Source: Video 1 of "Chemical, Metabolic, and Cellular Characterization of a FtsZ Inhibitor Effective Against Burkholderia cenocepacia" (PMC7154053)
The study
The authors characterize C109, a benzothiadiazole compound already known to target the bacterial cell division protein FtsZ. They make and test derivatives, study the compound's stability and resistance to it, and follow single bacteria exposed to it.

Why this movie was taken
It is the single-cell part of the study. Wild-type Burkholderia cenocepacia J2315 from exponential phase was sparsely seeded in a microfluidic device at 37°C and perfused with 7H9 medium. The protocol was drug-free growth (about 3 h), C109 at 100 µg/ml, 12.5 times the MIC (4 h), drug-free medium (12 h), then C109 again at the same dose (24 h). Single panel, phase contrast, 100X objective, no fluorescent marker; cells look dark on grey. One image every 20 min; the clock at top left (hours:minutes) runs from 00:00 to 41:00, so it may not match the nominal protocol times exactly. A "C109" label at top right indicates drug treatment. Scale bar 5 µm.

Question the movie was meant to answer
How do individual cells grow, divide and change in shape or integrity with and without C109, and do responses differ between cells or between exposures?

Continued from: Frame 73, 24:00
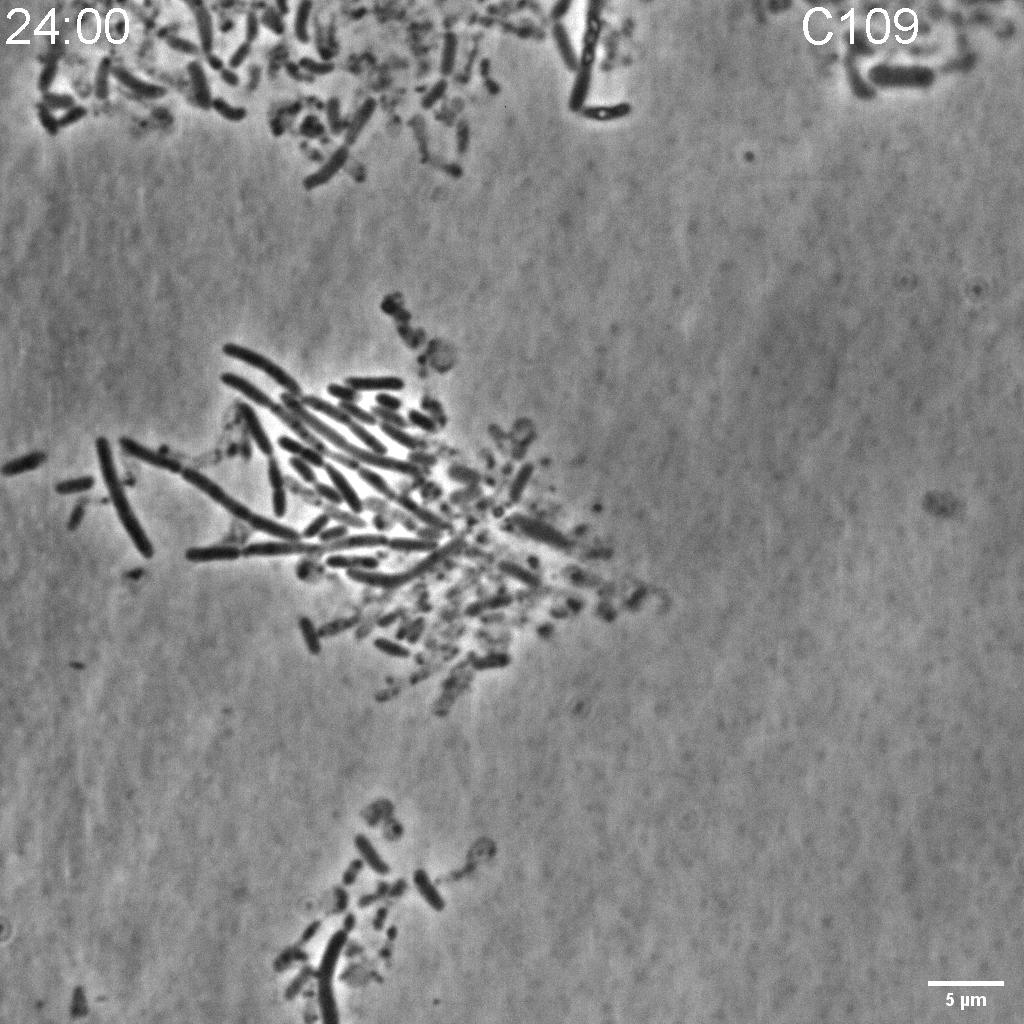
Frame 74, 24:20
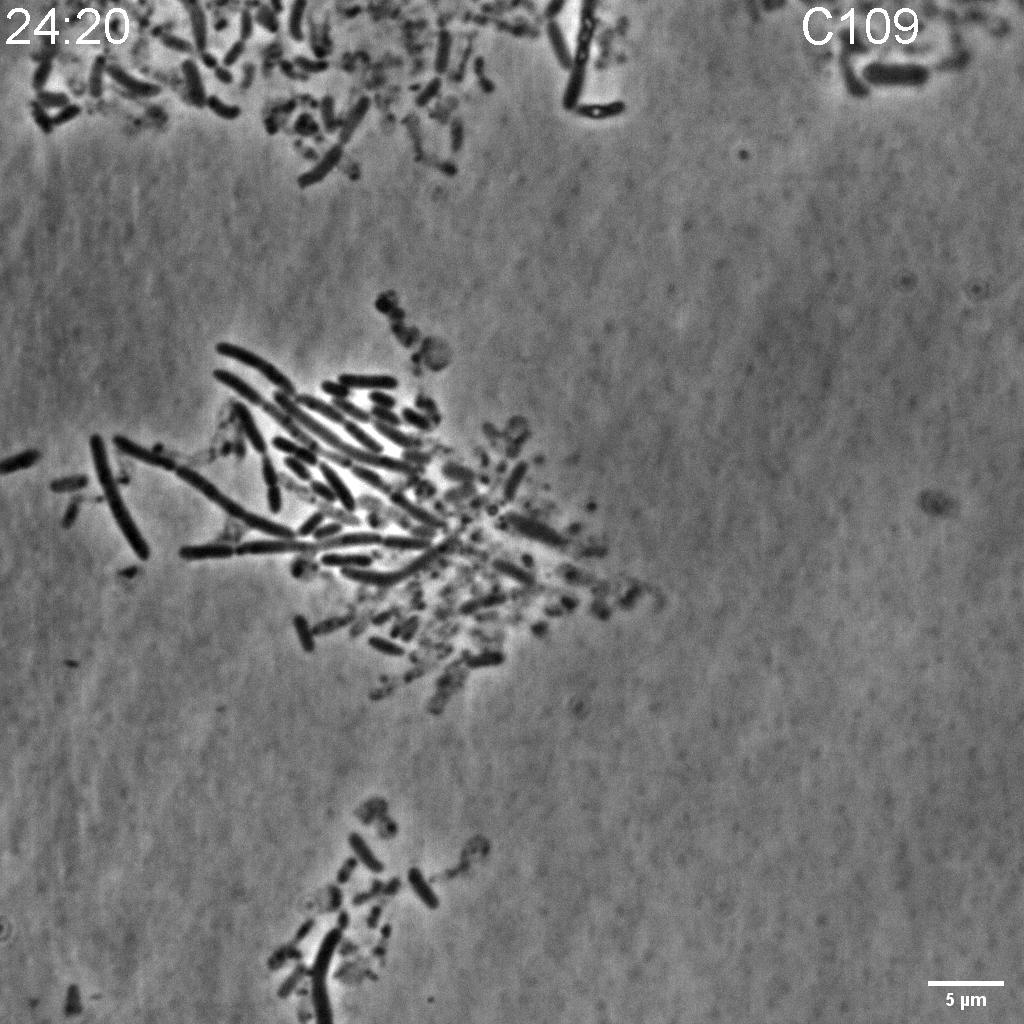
The recovered lineage changes little over these 20 minutes under C109. Most of its rods keep dense cytoplasm, but there is no clear new division. The detached curved rod lengthens from about 8.5 to 8.9 µm and still shows no clear septum, so wall synthesis probably continues at well below its drug-free pace. The left-edge filament gains only marginally beyond 13.5 µm. Its outer constriction and the waist behind the lower chain's end segment look slightly crisper, but this frame is in sharper focus, so I would not call that septal progress. Both pairs stay end to end, which still cannot separate a stalled septum from finished daughters that have not come apart.

The lower-edge rod that had a pale central gap at 23:40 is now almost continuous again. A finished septum would not vanish, so the gap was probably cytoplasm that drew back and then refilled the cell.

The one likely loss is a short rod lying just outside the detached curved rod. It turns from dense to pale while keeping its outline, consistent with leaking cytoplasm, and its longer neighbour, the original isolated rod, stays dense. The interior shells and the sparse clone's short dense rods do not visibly change.

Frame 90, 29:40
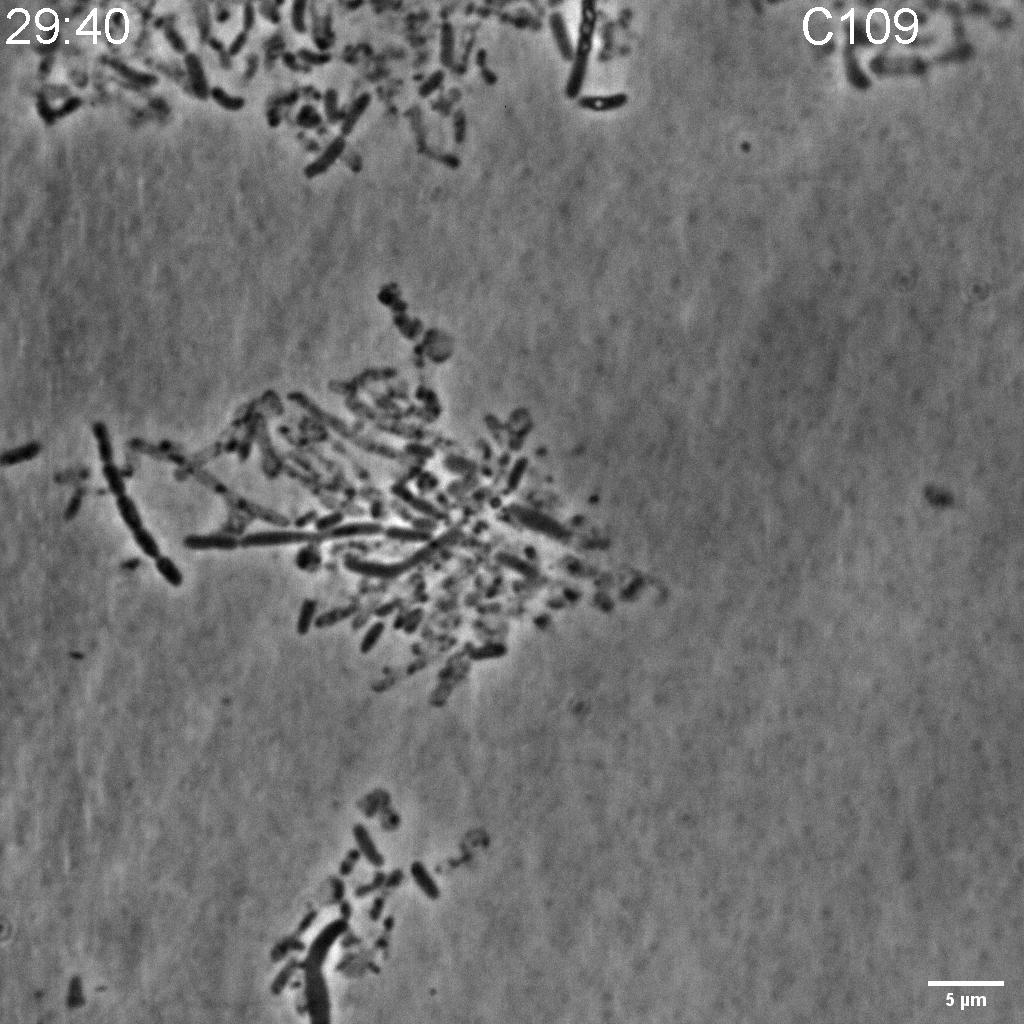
The recovered lineage now collapses under continued C109: most of its upper, dense rods become pale shells or fragments by 27:00. Several lose rod shape first. One rod is a spindle at 25:40 and a dense sphere nearly 2 µm across by 26:00, then a shell by 26:40. The lower-edge rod whose pale gap had closed swells into a thick oval by 25:40 and is debris by 26:20. Two more rods fatten from 27:00 into the spheres that stand at 28:00 and have burst by 28:20. The spheres are about twice as wide as the rods, so these cells truly rounded up rather than tipped on end. Probably the peptidoglycan fails and turgor swells the cell until the membranes rupture, the same route as the single rod that failed beyond the outer flank.

The left-edge filament stays dense until 26:40. By 27:00 its inner part is a ghost with a small bleb beside the outer constriction, while the outer segment fades more slowly, so the septal site was probably a weak point. The chain below survives.

The detached curved rod grows from about 8.9 to 12 µm and develops several constrictions, and by 29:40 a deep one nearly cuts off its 2 µm end cell, so septation is still not fully blocked. The thick filament at the sparse clone's lower end widens from about 0.9 to 1.4 µm without lysing, so the fates still differ.

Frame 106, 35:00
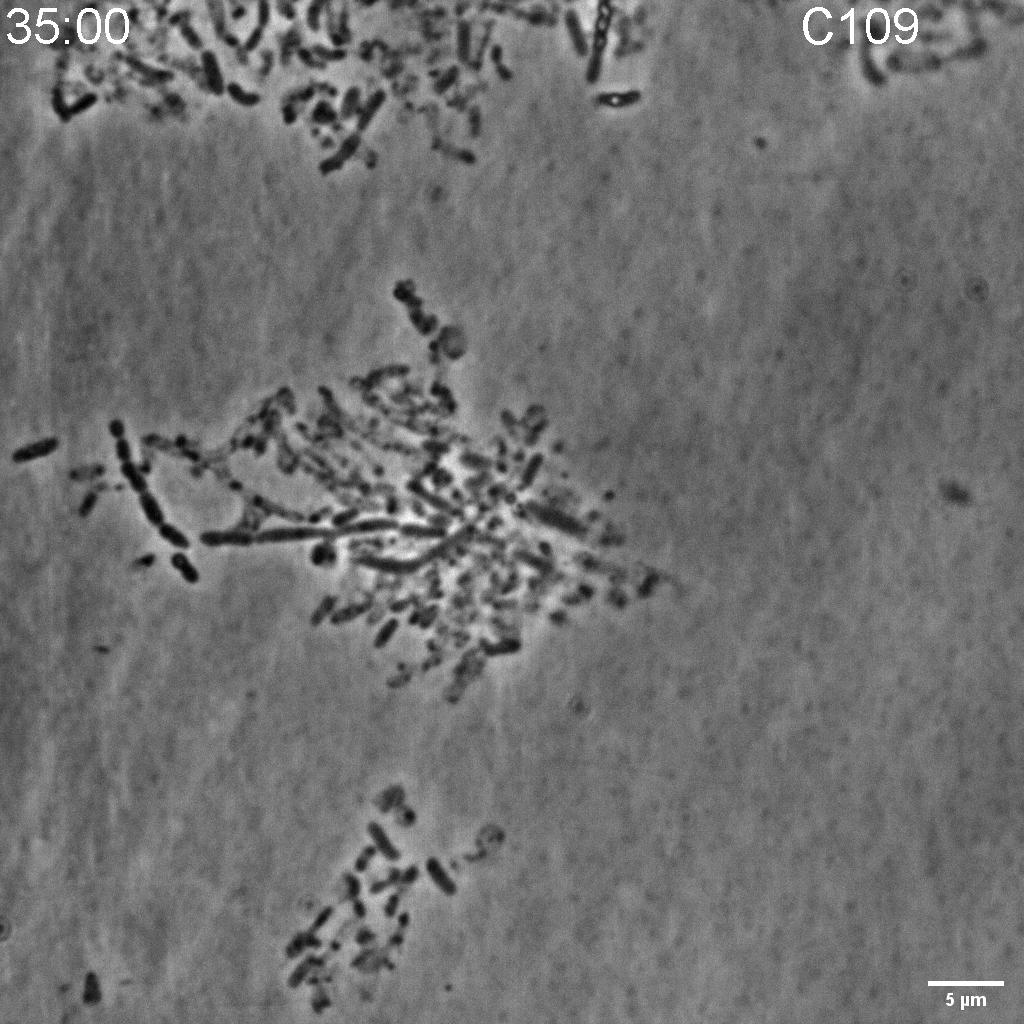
The survivors have mostly stopped growing under C109, although at least one septum still finishes. The detached curved filament releases a roughly 2 µm end cell by 30:20, so division is not fully blocked. Its remaining portion then stays near 9.5 µm while the constrictions become clearer. Septal wall remodelling could explain this, but so could slight shrinkage of cells that no longer elongate, and the segments still do not separate.

The sparse clone's thick filament is dense at 31:00. By 31:20 it has collapsed to a few granules and a very faint outline of its former tip, so widening probably ended in lysis rather than detachment. In the recovered lineage, a short rod at the lower edge pales by 30:40 while keeping its outline, a thick curved rod below the surviving chain thins and pales from about 32:20, and the upper shells fragment further. A rounded body beside that chain persists for the whole interval, so rounding does not always lead to rapid rupture.

After about 33:20 little changes. The dense chain and short rods are intact but not visibly growing, so their viability remains unknown.

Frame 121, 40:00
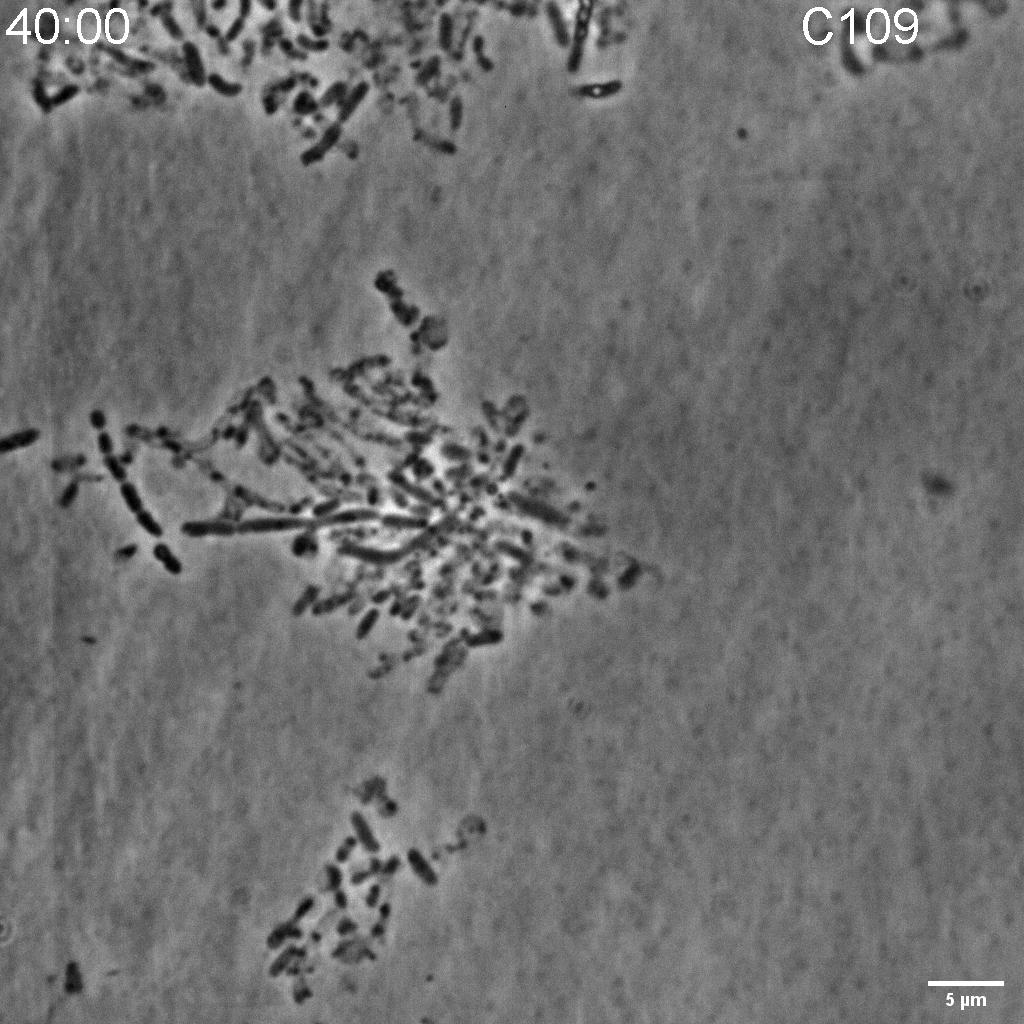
The surviving cells have settled into arrest under C109: over five hours I see no clear elongation, new separation or fresh lysis. The dense chain and the sparse clone's short rods keep their size and darkness, and the rounded body beside the chain persists. The released end cell stays waisted but undivided. The detached filament's constrictions neither open nor resolve, and it measures perhaps 5% shorter, close to measurement error. With no septum advancing, the earlier sharpening of its constrictions looks less like active division, though slight shrinkage is not proven.

Lysis has faded along with growth. With wall-targeting antibiotics in other bacteria, killing often depends on active wall synthesis, so cells that stop growing may avoid rupture. That probably applies here, but the most fragile cells may simply have died first. About twenty hours into labelled exposure, dense cytoplasm shows only that cells have not emptied. They could be dormant and tolerant, or dead with an intact envelope; only regrowth after washout or a viability marker would tell.

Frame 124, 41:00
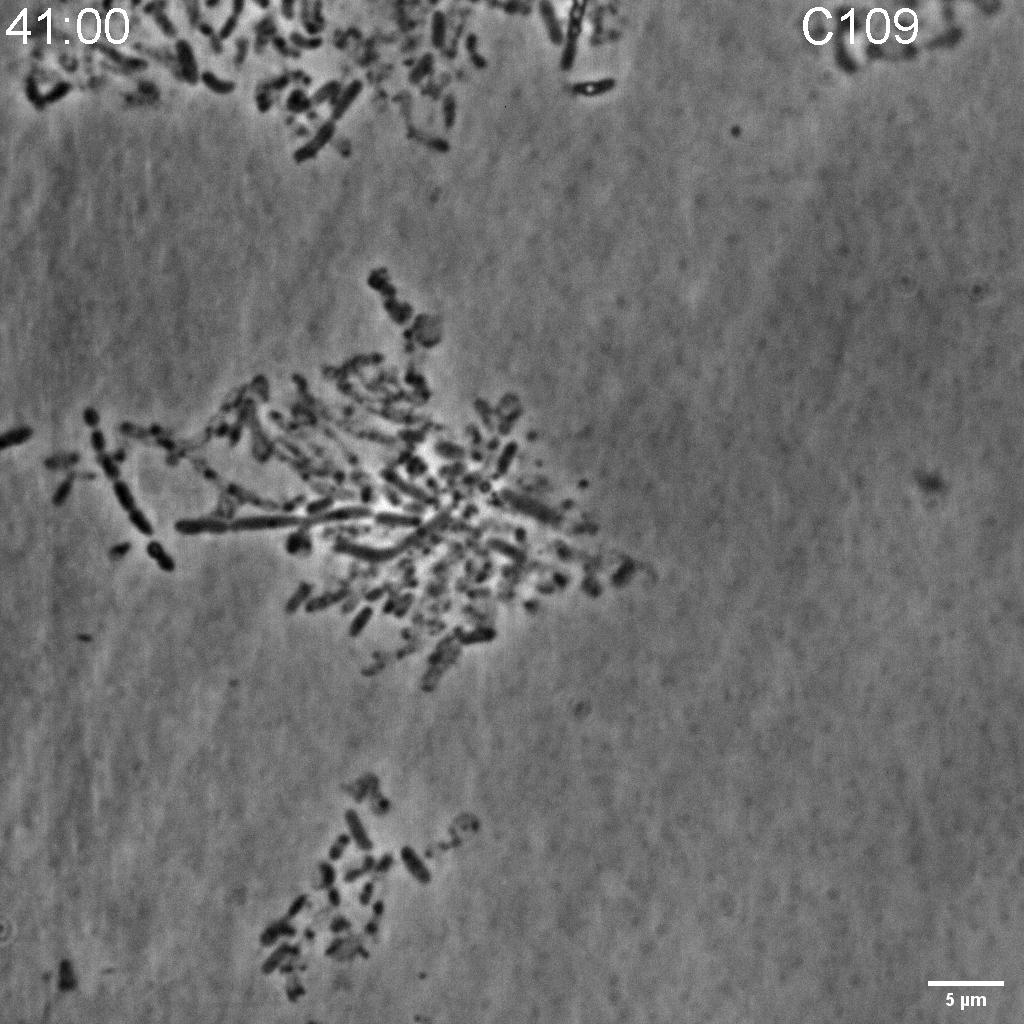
The surviving cells stay arrested under C109 through this last hour, the final one recorded. The dense chain, the released end cell, the detached filament and the sparse clone's short rods keep their length, constrictions and darkness, and the rounded body still neither swells nor empties. Every cell and shell shifts together, so this is stage drift rather than movement or growth. The filament shows no further shortening, so the slight shrinkage I raised earlier gains no support.

Across the movie, C109 delayed division more than it abolished it, slowed elongation, and led to lysis that struck sister cells at very different times. After the first exposure one lineage regrew. Its collapse in the second argues that regrowth came from escape or tolerance rather than uniform, stable resistance. The second exposure ends without washout, so whether these last dense cells could also regrow remains unknown.

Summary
In *B. cenocepacia*, FtsZ-dependent septation normally keeps pace with wall elongation. Before the drug (00:00–03:20), rods stay near 2–3 µm. Cell number doubles in roughly 70–90 minutes and cell area in nearer two hours, as cells that start long become shorter. During the first labelled C109 exposure, about three hours, growth slows and in at least one rod stops by 05:20. Septation is delayed but not abolished, some cells lengthen or thicken, and lysis under drug begins by 04:00.

Lysis continues for more than ten hours after the label disappears. One lineage, traceable to a short rod constricting by 10:20, divides regularly and reaches about 50 mostly short rods by 18:00. In the second exposure, labelled by 20:00, it elongates, still finishes some septa, then mostly collapses by 27:00–28:20. Some cells become spheres before bursting. From about 33:20 the survivors are arrested.

One rod that settled apart from both clones by 02:20 grew to 3.5 µm under the first exposure, stopped, and is still dense at 41:00. The rod that rounded up and failed at 23:20–23:40 was a different cell, carried in by 18:40.

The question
The movie answers partly. Without C109, cells couple growth to division (00:00–03:20). With it, they elongate slowly, septate late and often lyse (04:00–06:20, 24:00, 26:00–28:20). Responses clearly differ between cells: at 18:00 short dividing rods, dense non-growing rods, filaments and ghosts coexist. Other work on C109 reports marked filamentation and misplaced FtsZ (PMC6256756). Here filaments form too, but slowed growth and lysis are as prominent. The two exposures share slowed growth, delayed division, rounding and lysis. The second includes the collapse of the regrown lineage, but it lasted far longer and met cells with different histories, so they cannot be compared fairly. FtsZ is unlabelled, there is no untreated control, and neither viability nor regrowth after the second dose was tested.

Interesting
Division and survival come apart. The left-flank filament septates by 09:40, hours after the label disappeared, yet collapses by 14:00. C109 may leave lasting wall damage, or hit a second target. I am fairly sure of the event, not its cause. FtsZ fusions, fluorescent D-amino acids and measured drug washout could test this.

Some cells round up before disappearing (05:40, 23:20, 26:00–28:00). Their width reaches 1.5–2 µm against under 1 µm for a rod, which suggests peptidoglycan failure before membrane rupture. In *Vibrio cholerae*, wall inhibitors also produce spheres, but those survive (PMC4401780). I am moderately sure; wall and membrane dyes at one-minute intervals, with or without osmotic support, would test it.

Pale gaps inside rods can open and close (06:00–06:40, 09:40–10:40, 23:40–24:20), so a gap is not proof of a septum. Reversible shrinkage of cytoplasm inside an intact envelope is my best guess. At least two of these rods later lysed, so the gap may warn of a failing cell. A membrane dye with a cytoplasmic marker would show it.

A few neighbouring cells at the upper field edge contain bright internal spots, visible by 12:20 and clear at 18:00, 24:00 and 41:00. They could be storage granules such as polyhydroxybutyrate, made by *Burkholderia* relatives (PMC3691592), or gaps where cytoplasm has shrunk. I am confident of the spots but unsure of their identity. Nile red or BODIPY and a granule-deficient mutant would show what they are and whether granules affect survival.

